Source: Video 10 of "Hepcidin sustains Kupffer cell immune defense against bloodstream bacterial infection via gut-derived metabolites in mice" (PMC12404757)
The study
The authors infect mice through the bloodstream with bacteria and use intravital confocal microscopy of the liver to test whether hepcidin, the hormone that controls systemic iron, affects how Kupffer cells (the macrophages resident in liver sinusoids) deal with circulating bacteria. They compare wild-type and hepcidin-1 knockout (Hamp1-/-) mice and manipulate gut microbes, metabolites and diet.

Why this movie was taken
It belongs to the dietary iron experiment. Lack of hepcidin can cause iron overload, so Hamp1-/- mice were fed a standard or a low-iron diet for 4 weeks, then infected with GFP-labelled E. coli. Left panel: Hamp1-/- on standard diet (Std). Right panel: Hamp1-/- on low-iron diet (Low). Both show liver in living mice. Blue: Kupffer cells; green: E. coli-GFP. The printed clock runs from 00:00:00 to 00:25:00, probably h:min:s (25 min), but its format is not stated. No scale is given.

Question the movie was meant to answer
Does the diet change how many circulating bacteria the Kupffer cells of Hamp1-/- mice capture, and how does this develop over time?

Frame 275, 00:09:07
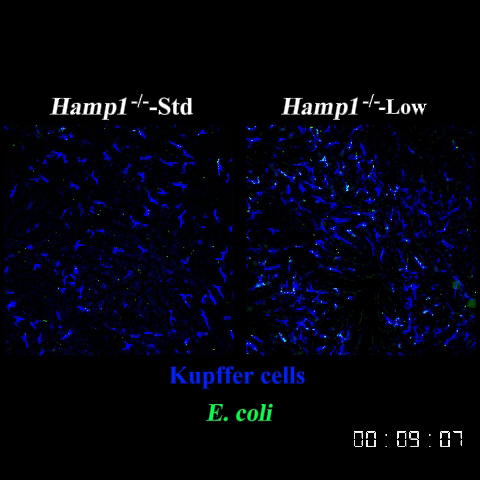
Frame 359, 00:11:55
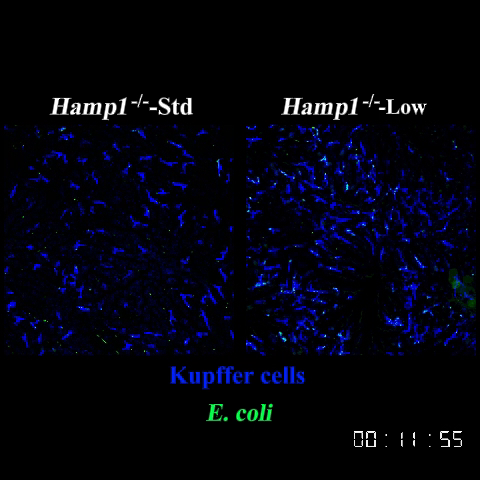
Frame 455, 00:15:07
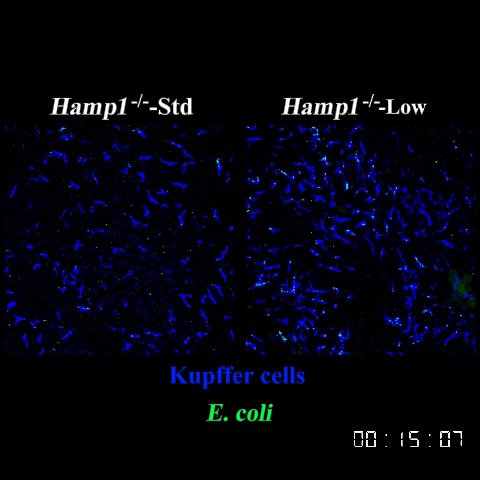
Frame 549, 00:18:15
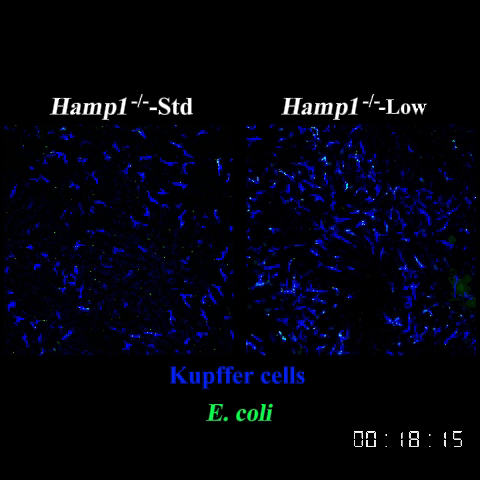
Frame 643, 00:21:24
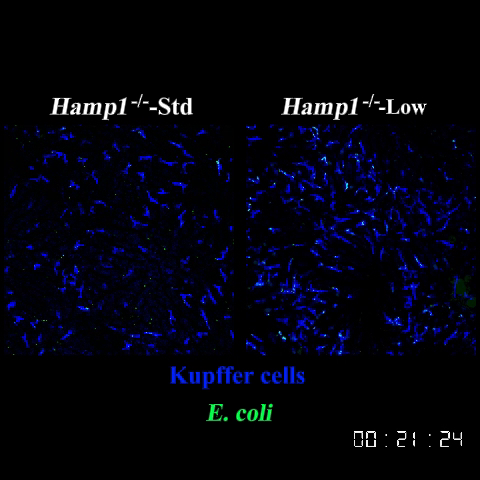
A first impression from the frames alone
Hepatocyte-sized cells brighten one after another, form a patch, then partly fade. A smooth GFP-channel signal fills cell-sized areas from about 07:51, spreads to adjacent areas by 10-12 min and slowly dims. A round body at the field edge is already faintly visible in the first minutes, so the patch may grow from an existing focus. Around 10:00 a lace-like texture briefly extends from the patch, then the signal becomes more compact. Nearby Kupffer cells stay in place, which argues against a simple focus shift. Spread between neighbours over minutes could reflect local injury, a gap-junction-linked metabolic change in autofluorescence, or uptake of released GFP. No cause is established, and a light-induced effect is possible. The background does not predict it.

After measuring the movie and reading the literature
Liver cells brighten in turn, then fade
At the edge of one infected liver, about five cells the size of liver cells light up in turn and dim; one similar cell was seen in each of two other livers, one given no GFP bacteria, so the glow may be the cells' own fluorescence during injury, which was not tested.

Cause first: nothing here tests death, the fluorophore or the trigger. No viability dye, spectra, uninfected liver or laser-dose series is available.

What is seen is real. In one of two panels of Video 10, the low-iron liver, a round body at the right edge is green from frame 1. Four neighbouring cell-sized regions fill smoothly with green, half-rising at 8.7, 10.0, 11.3 and 12.8 min, and a separate cell at 17.5 min. At about 9.5 min the edge body peaks and drops while a lace-like pattern appears around it, mostly gone by 12 min. The patch grows from 42 to 734 px and shrinks to 252; the standard panel stays at 20-33. Tissue near it moves 0.3 px or less and sharpness is flat, so focus drift does not explain it. Fading is partial: 2 of 5 cells return near background. The order is not a clean wave: cell 1 precedes the edge body's jump, and the region nearest cell 1 rises last.

Two other independent cells narrow the cause. One is in the WT panel of Video 4, without GFP bacteria; one is in a Hamp1-/- field shared by Videos 1 and 2. Each flares once singly, and in both, 2 of 2, blue falls lastingly (about 50 to 20, and 53 to 15) more than in controls. So a single-cell flare can occur without GFP bacteria or a low-iron diet, each statement resting on one or two cells. Eight panels of Videos 7 and 9 gave none, with a weak screen. Against a simple redox switch: in Video 2 blue falls mainly after the green peak, a neighbour lost blue without a flare, and the Video 1 cell brightened again later.

The best reading, about 0.6, is focal hepatocyte injury with a rise in the cell's own fluorescence. Light or preparation damage is the simplest trigger; infection and ischaemia remain. GFP release is less likely but not excluded for the multi-cell patch. Spread by contact is untested. One Kupffer arm loses label beside cell 4, but label falls in the surrounding ring too.

In the source, passages read, Figure 7, S6 and S20 do not show the event. Nearest opened paper is PMC3950152: cell-by-cell loss of blue autofluorescence in living liver, with a photodamage warning. What remains is a minutes-long green flare and one multi-cell focus: a new case of a known kind, and a caution that smooth green areas need not be bacteria. Imaging unlabelled, uninfected liver at two laser doses with a membrane-integrity dye would decide.

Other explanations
1. Uptake or spread of GFP from lysed bacteria, about 0.15 for the main patch. For: lace appears as the edge body drops. Against: 1 similar cell in a liver without GFP bacteria; pHrodo dye there not excluded, and that cell is single, so the multi-cell patch could still differ.
2. Contact-linked spread between neighbours as the mode of spread (overlaps the best explanation), about 0.12. For: adjacent cells rise over about 4 min. Against: cell 1 precedes the edge body's jump, the nearest region to cell 1 is last, and a separate cell fires at 17.5 min. One regional insult with different thresholds fits equally.
3. Movement into focus, under 0.05. Against: registration and sharpness. Local swelling or tilt may explain the lost Kupffer arm.
4. Splice, gain or compression, under 0.03 for the event; compression may shape the end plateau.
5. Reversible metabolic transient without injury, about 0.15. For: 2 of 5 main cells return near background. Against: lasting blue loss in 2 of 2 readable cells.

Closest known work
Nearest: PMC3950152 (passages read), intravital liver after ethanol: all-or-nothing mitochondrial depolarisation in single hepatocytes with NAD(P)H loss beside unaffected neighbours, and a warning about photooxidation and photodamage. Same: cell-by-cell blue loss in living liver. Differs: rhodamine 123, hours, low death. Left as new: a minutes-long green flare, and in one focus a sequence of about five cells with a lace.
PMC11947162 (passages read): iron-dependent ferroptosis spread by cell contact in culture. Differs: induced, death measured; no such test here.
PMC7880414 (passages read): E. coli-GFP capture in injured liver; no autofluorescence passage found.
PMC3390051, PMC13440254: search results only.

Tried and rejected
- Patch-specific Kupffer loss: 0.40 in patch (lowest 2% of shifted patches, which overlap), but the ring falls as much; rejected.
- Spread outward from the edge body: cell 1 precedes its jump and cell 4 is last though nearest cell 1; not supported.
- Clean redox pairing of green and blue: Video 2 blue falls after the green peak, and a neighbour lost blue without a flare.
- Automatic search: finds the main patch (882 px) and the Video 4 cell; swamped by background in Video 1, false hits from loaded Kupffer cells in Videos 2 and 9, so absence elsewhere is weak.
- Faint cluster in Video 7 did not resolve into a flaring cell.
- Counting Videos 1 and 2 separately: same-time frames correlate 0.64-0.67, different times 0.10-0.21; rejected.
- Nine searches of open titles and abstracts surfaced no paper on this flare in liver.

